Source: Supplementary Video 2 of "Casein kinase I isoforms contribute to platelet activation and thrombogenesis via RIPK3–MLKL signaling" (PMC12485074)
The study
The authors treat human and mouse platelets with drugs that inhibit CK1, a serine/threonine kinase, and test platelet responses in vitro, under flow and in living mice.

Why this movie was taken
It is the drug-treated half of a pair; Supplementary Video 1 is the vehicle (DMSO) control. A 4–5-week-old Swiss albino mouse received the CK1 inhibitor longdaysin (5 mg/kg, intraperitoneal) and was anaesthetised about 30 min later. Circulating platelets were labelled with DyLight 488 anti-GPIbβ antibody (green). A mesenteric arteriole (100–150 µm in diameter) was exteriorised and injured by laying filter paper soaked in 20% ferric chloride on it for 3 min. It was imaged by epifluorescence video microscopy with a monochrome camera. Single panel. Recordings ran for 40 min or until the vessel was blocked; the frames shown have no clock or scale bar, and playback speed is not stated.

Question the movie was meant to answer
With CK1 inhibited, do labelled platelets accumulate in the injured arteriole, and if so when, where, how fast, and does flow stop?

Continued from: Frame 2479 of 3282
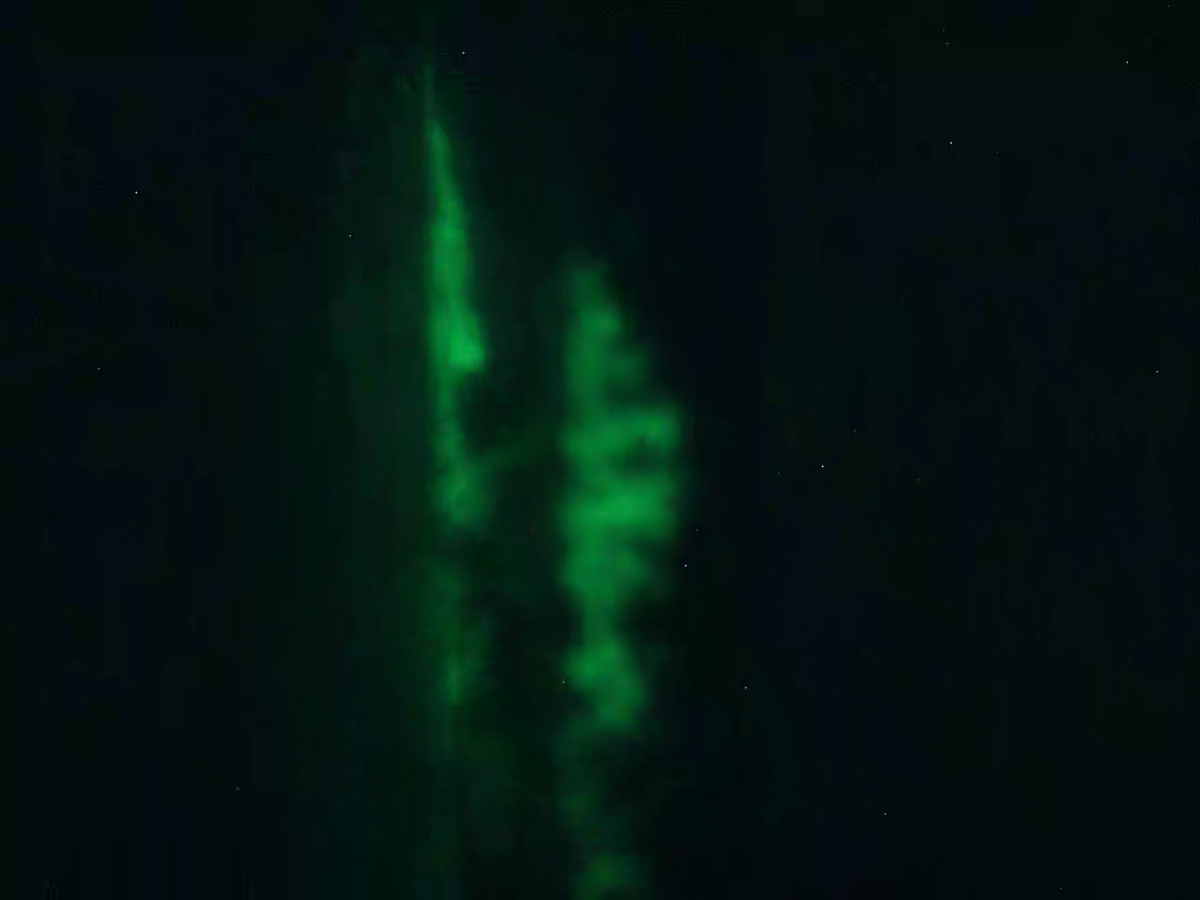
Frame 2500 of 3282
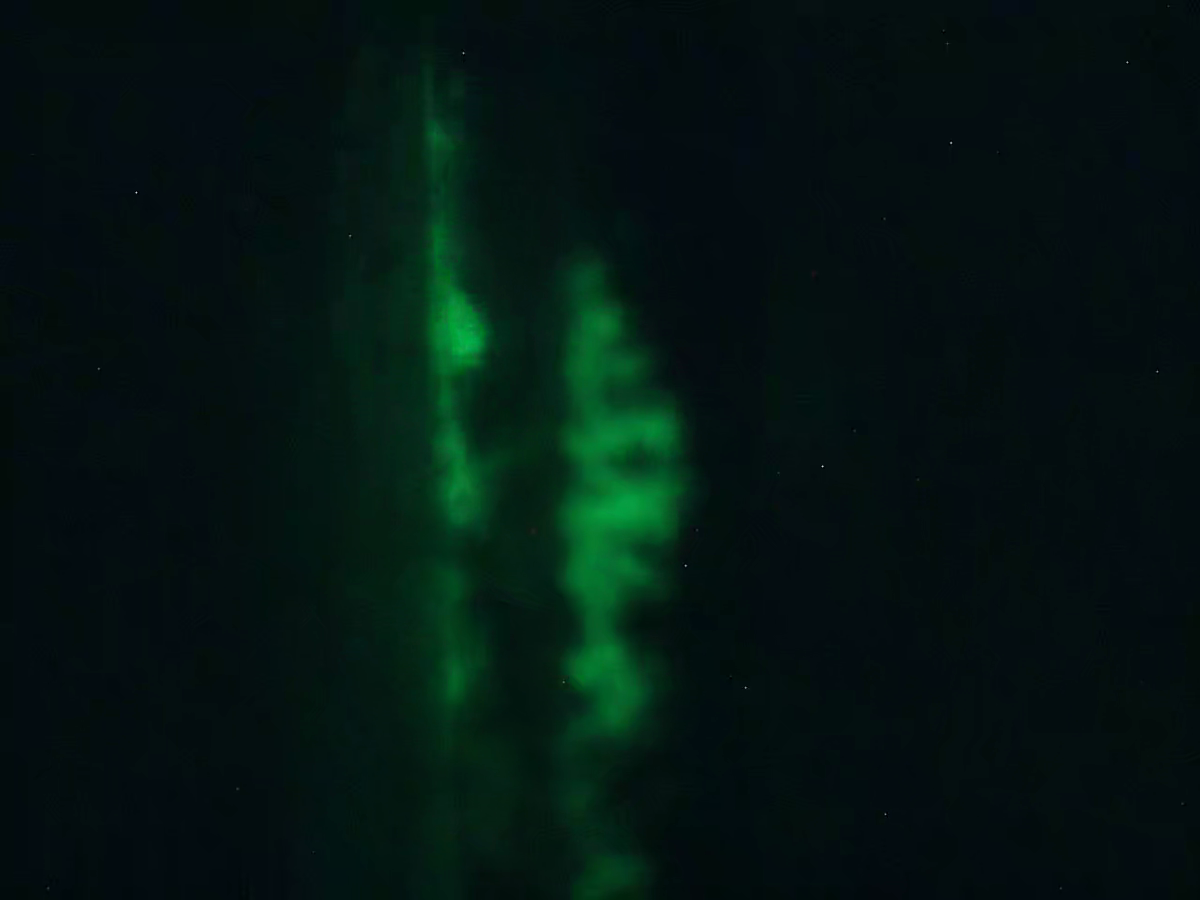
The thrombus that had just regrown on the streak's line is already coming apart, so its late thickening was another transient swell. Its lumen-side platelets thin progressively above the blunt end, leaving a narrow wall streak that then fades in its upper part. The blunt end stays put and stands out as a compact knob bulging into the lumen. The knob's brightest part hardly changes while its total anti-GPIbβ signal falls, so platelets lost from above have not simply packed into it, and shedding under shear is more likely. A small focus appears late near the top of the streak, either a fresh deposit or a surviving remnant.

The long mass beside the dark strip keeps its shape and brightens slightly, which argues against general defocus and fits better platelet retention there, perhaps at lower shear. The faint oblique strand dims. With CK1 inhibited, platelets can rebuild repeatedly on this line but hold only parts of what they build; no bridging mass is visible.

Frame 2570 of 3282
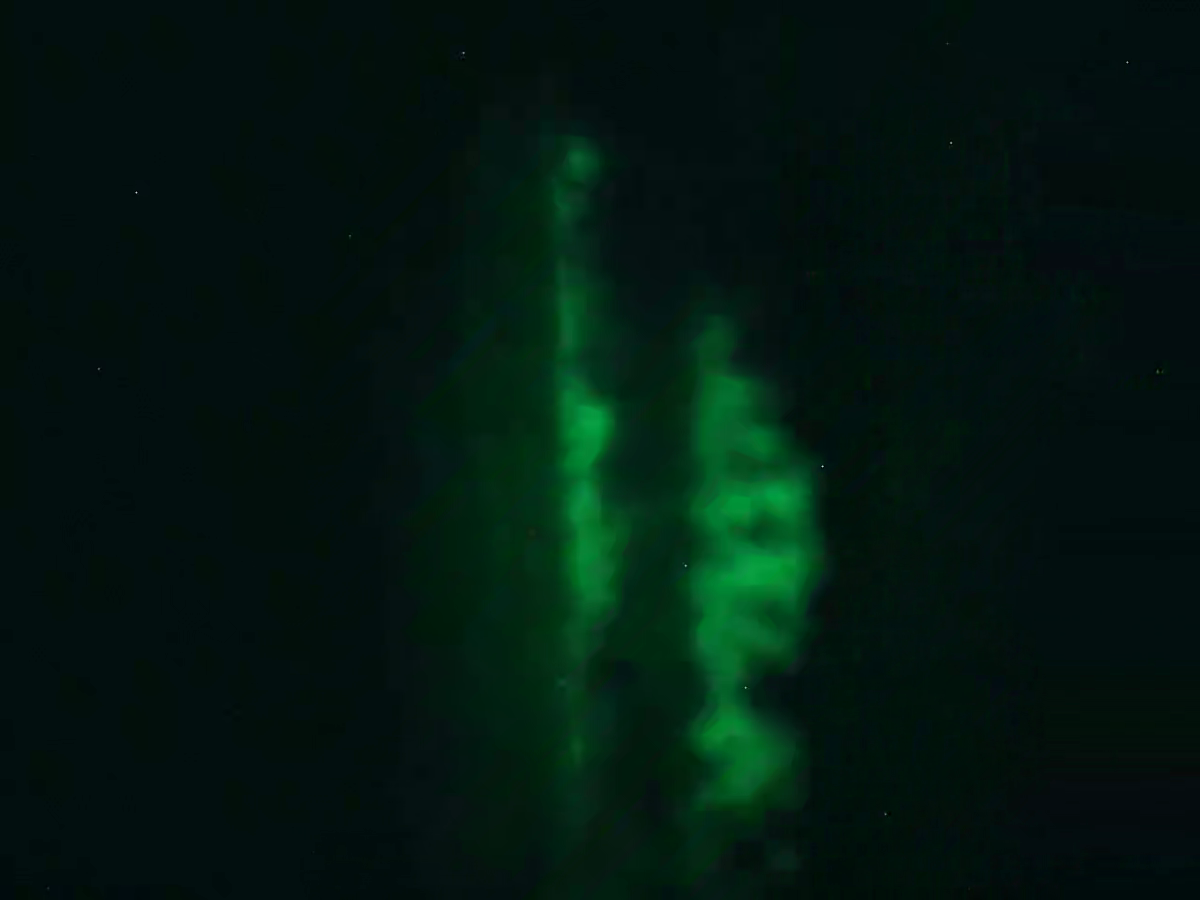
The vessel-wall thrombus sheds again and starts rebuilding while the aggregates beside the dark strip hold, all with CK1 inhibited. The compact knob on the streak's line loses most of its anti-GPIbβ signal early, although the long mass stays similarly bright, so general defocus is an unlikely cause. That corrects my view of the blunt end as the part that endures. A new bulge then forms slightly lower and joins the aggregate below, filling their former gap. The uppermost focus also strengthens as the lowest deposit fades. Platelets are probably re-adhering to still-reactive wall through αIIbβ3 bridges, though incoming platelets cannot be seen.

The large sideways and lengthwise excursions move both rows past fixed sensor specks, so this is repositioning, perhaps deliberate. They briefly reveal a broad, lobed aggregate farther down the dark-strip row, showing substantial thrombus outside the usual view. Its hidden extent means occlusion there cannot be excluded; in the usual view, no mass visibly bridges the lumen.

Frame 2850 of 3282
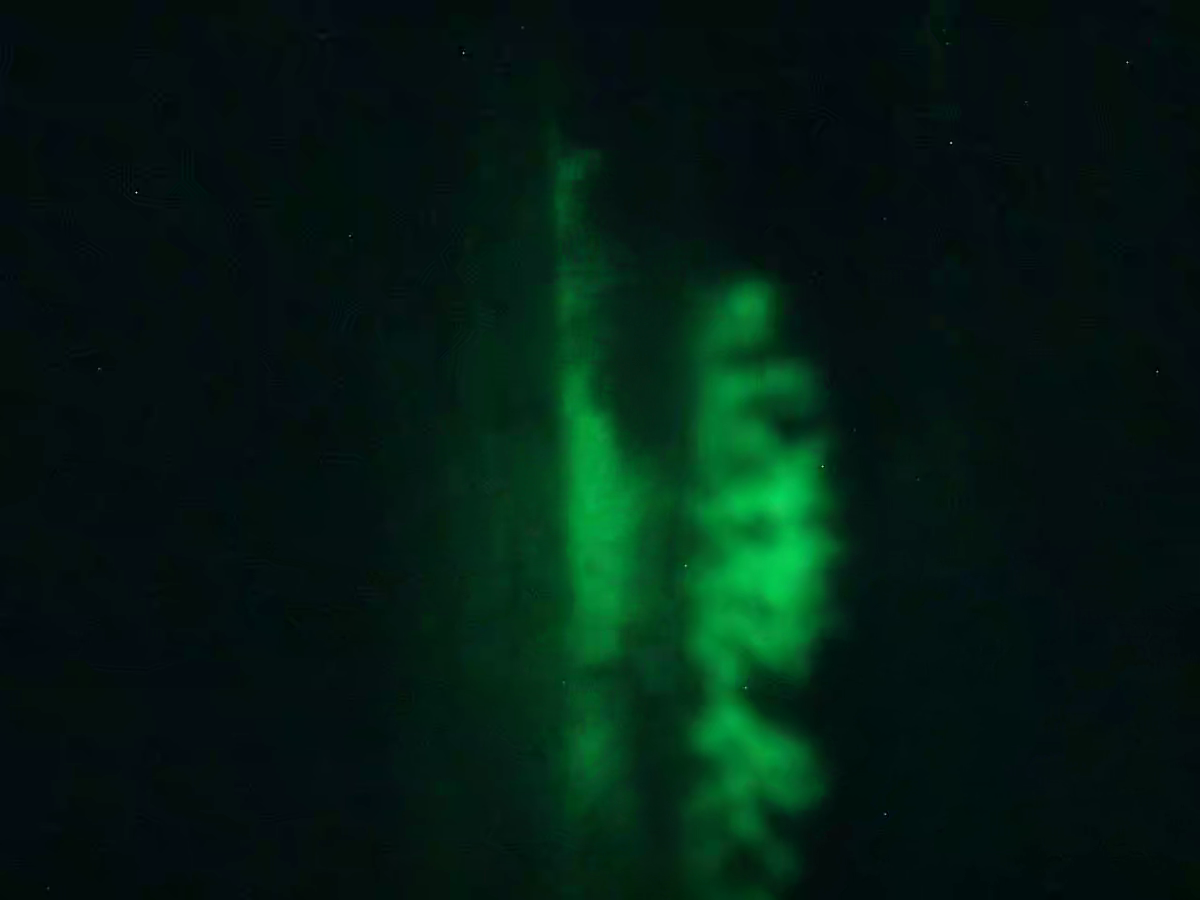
The platelets are now gaining ground in both rows, and with longdaysin present the rebuilt wall thrombus lasts longer than its recent predecessors. On the streak's line, the new bulge and the aggregate below it fuse into one broad mass, tapered above and blunt below, whose anti-GPIbβ signal climbs by more than half. Its upper part narrows for a while, then fills out again with a hazy fringe toward the lumen. Platelets are probably joining a reactive, αIIbβ3-linked surface faster than shear strips them. Loss continues elsewhere: the uppermost focus dims early, the streak just above the mass swells, falls by about two-fifths and partly refills, and a deposit below comes, weakens and returns.

Beside the dark strip, the long mass holds its ridged pattern as its middle brightens steadily, its upper end grows into a rounded lobe, and its lower branches extend to the edge of view. The tissue stays nearly still, so this is probably continued recruitment and packing, again with better retention than on the other line. The gap between the rows narrows and fills with haze, part of it probably glare from the masses on either side. It is still darker than they are, so no clear bridging mass or occlusion is visible.

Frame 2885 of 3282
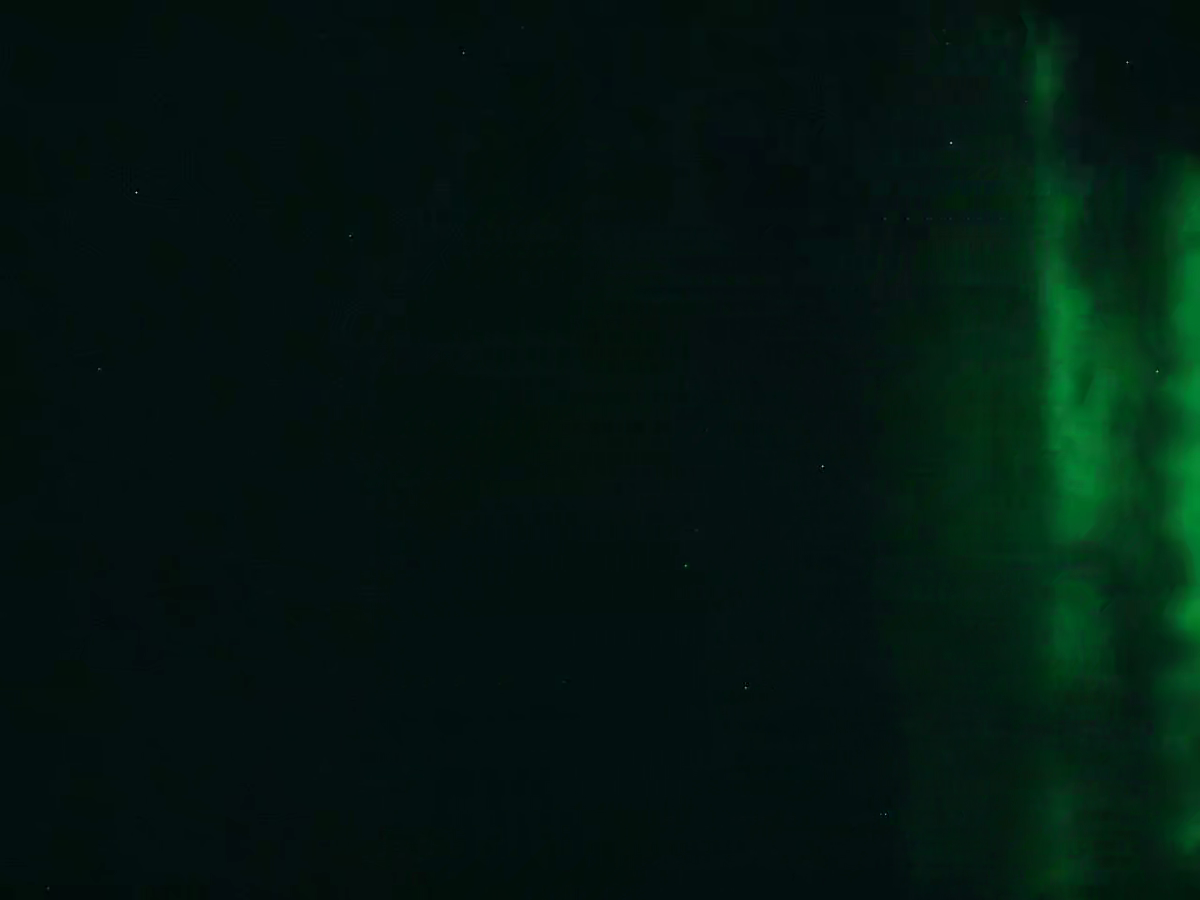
The platelet aggregates stay attached and keep their arrangement while the whole preparation is moved, so this interval shows firm anchorage rather than growth or loss. Both rows travel together, first along the vessel axis and then far sideways past the fixed sensor specks, probably because the operator repositioned the field. The long mass beside the dark strip is therefore largely leaving view, not embolizing.

The wall thrombus on the streak's line dims during the slide, then regains a clear edge as the motion slows, with its tapered top, blunt lower end and the gap beneath intact. Blurring from movement explains that better than shedding and rapid regrowth.

The shift briefly exposes another lobe at the lower end of the dark-strip row and faint anti-GPIbβ signal farther down the streak's line, so platelet cover continues along both. The tissue newly visible beyond the streak is dark, which suggests that deposition is confined to these vessel lines. No bridging mass is visible, but occlusion outside this view remains untested.

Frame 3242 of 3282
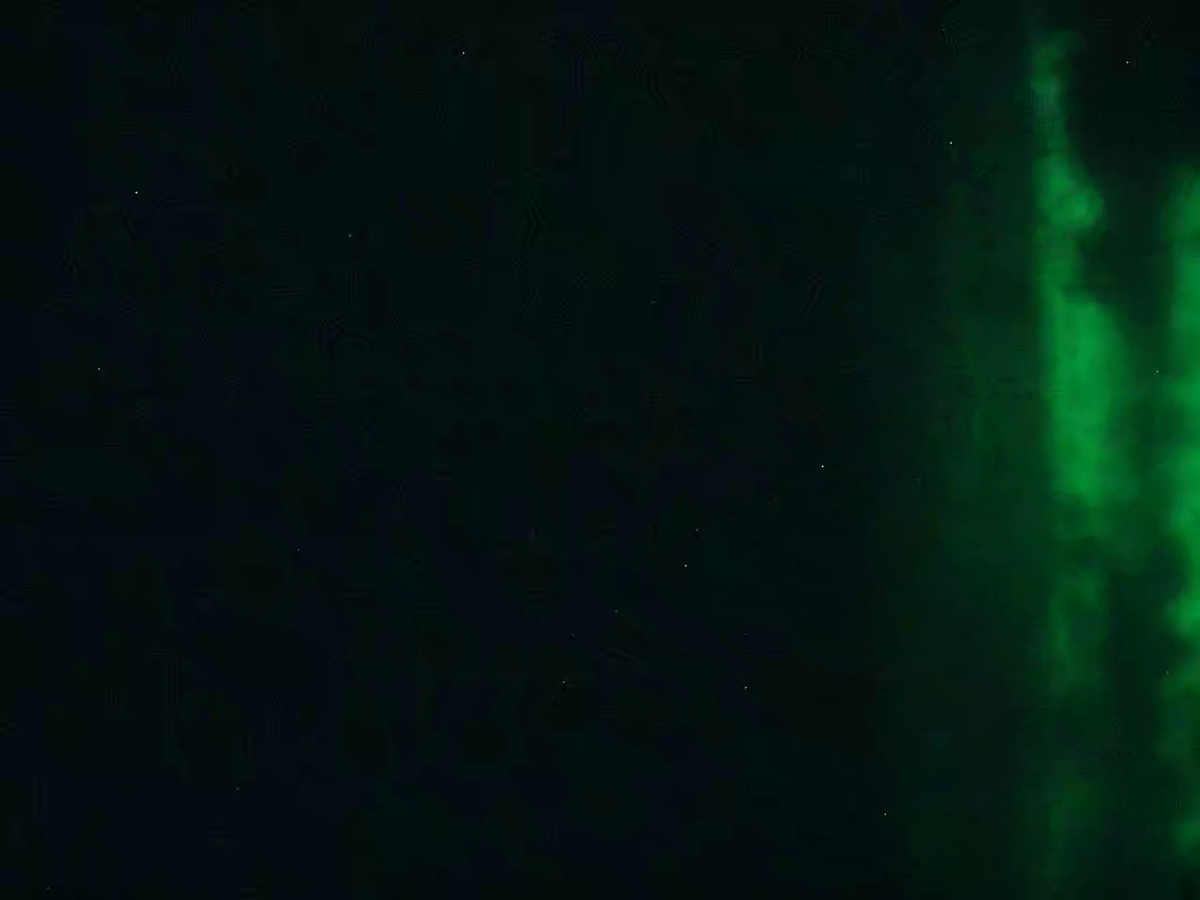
The wall thrombus fills out early and then almost stops changing, the longest quiet spell since it began cycling. As the tissue settles, the mass on the streak's line broadens toward the lumen and gains about a quarter in anti-GPIbβ signal. Above it a rounded knob of platelets emerges, separated by a notch, and more than doubles in brightness. Some of this is refocusing after the slide, but the aggregate below and the visible dark-strip edge change only slightly meanwhile, so local recruitment probably contributes too. From then on, both the knob and the mass keep their outlines, and their signal drifts by little more than a tenth.

Earlier bulges on this line collapsed within shorter intervals, and their clumps crept toward the tapered end; that creep is no longer detectable. Platelet gain and loss have become balanced or slow. Thrombin, fibrin and packing may have stabilised the mass despite CK1 inhibition. Alternatively, flow may have slowed or stopped because of a blockage outside view, removing both the supply of platelets and the shear that strips them. No moving platelets are visible to separate these. A hazy but unfilled gap remains between the rows, so this view shows a large, persistent thrombus without demonstrated occlusion.

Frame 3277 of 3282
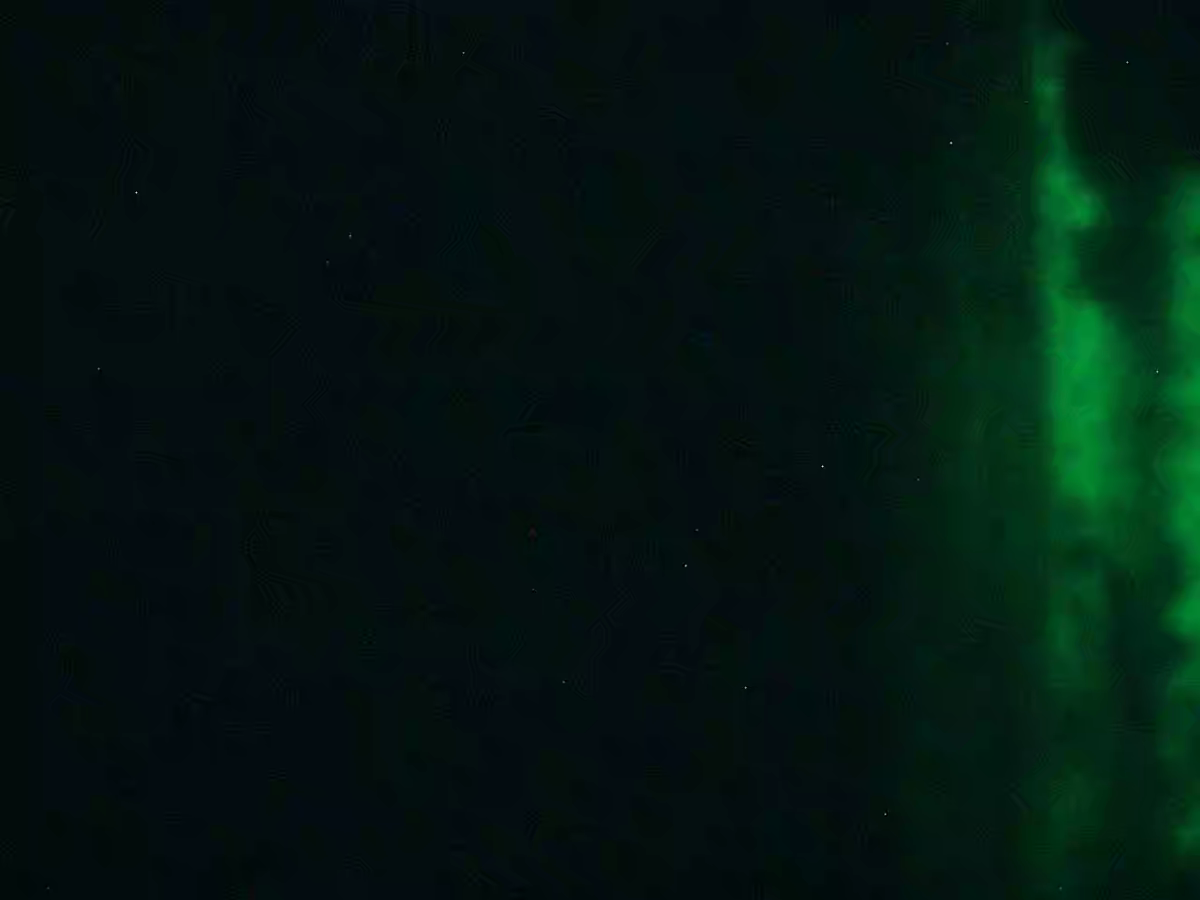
The platelets hold the arrangement they had reached, with no clear gain or loss, so the quiet spell continues almost to the end of the recording. The knob, the notch beneath it and the broad wall mass all keep their positions, as does the visible edge of the row beside the dark strip. The notch looks slightly darker and the knob less rounded, but image texture changes at the same time, so I would not call this shedding. The last frames are nearly identical, and compression could hide small exchanges of platelets.

So short an interval cannot separate a stabilised thrombus from one sitting in slowed or stopped flow. With CK1 inhibited, platelets here have adhered, aggregated and repeatedly rebuilt thrombi, yet a darker gap still separates the rows and no occlusion is demonstrated in view. Whether longdaysin delayed or weakened that growth can be judged only against the vehicle control.

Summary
Ferric chloride turns a non-adhesive arteriole wall into a platelet-capturing surface. In other studies, GPIb–von Willebrand factor binding slows platelets, collagen and thrombin activate them, and ADP, thromboxane A2 and αIIbβ3 bind them into aggregates while shear strips loose ones. The anti-GPIbβ label reports platelet number, not activation.

Here, with longdaysin present, no clear aggregate was visible at frame 1. Anchored foci appeared between frames 498 and 743, and net local growth followed by 834. On the line away from the dark strip, platelets built a thrombus that first halved (about 1261–1351), then reached roughly halfway across the apparent lumen near 1495, and by 1687 had lost about half its signal again. Regrowth by 2479 collapsed by 2570. Beside the dark strip, separate deposits fused into a long mass by 2479 and were better retained. A third mass on the first line grew until about 2980 and then stayed nearly unchanged to 3277. Tissue movement, focus and stepwise changes in image brightness limit some comparisons.

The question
The movie answers it partly. Labelled platelets do accumulate with CK1 inhibited: foci are evident by frame 743, and large masses along two vessel-parallel lines are clear in 2500 and 3277. Growth is patchy and, on one line, repeatedly reversed (1261–1351, 1603–1687, 2479–2570). Real rates and onset times cannot be given, because there is no clock or stated playback speed. Streaming platelets are not resolved, but clumps creeping along one line (1351–1633, 2257–2461) suggest that blood was still flowing then; flow after about 3000 is unknown. A hazy but darker gap persists between the rows at 3277, so occlusion is not demonstrated, but deposits outside the view leave it possible.

In the vehicle movie, foci on one line fused into a nearly continuous thrombus along the visible vessel by frame 757 of 1270 and kept thickening, also without visible occlusion. This fits less stable thrombi with longdaysin, but it is one vessel each, and frame counts need not mean equal times.

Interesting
First, one thrombus line swelled and collapsed while neighbouring deposits held (2479–2570). Stretches of it lost 54–86% of their peak signal in 1153–2041; comparable stretches of the vehicle thrombus lost at most about 28% between image jumps. Weak outer-platelet cohesion could explain this; non-occlusive thrombi also shrink without the drug [PMC13004377]. I am fairly confident of the cycles, less of embolization. Count downstream emboli in blinded control and treated vessels, with P-selectin and fibrin labels.

Second, the dark-strip row retained platelets better and did not creep, with a straight edge on one side and ridges on the other (2500). It could be a neighbouring, lower-shear venule, or a less exposed part of the same arteriole. In the vehicle movie, a similar dark strip stayed almost free of platelets. The contrast is clear, the vessel identity uncertain. Label plasma and smooth muscle, image in depth, and measure flow in each vessel.

Third, the last wall mass became nearly static and its creep stopped (about 3000–3277). Fibrin stabilisation or stopped flow could both produce this. I am confident of the quiet spell, but cannot choose a cause. Combine fibrin imaging with red-cell velocity or Doppler, and survey the vessel beyond the field for a blockage.

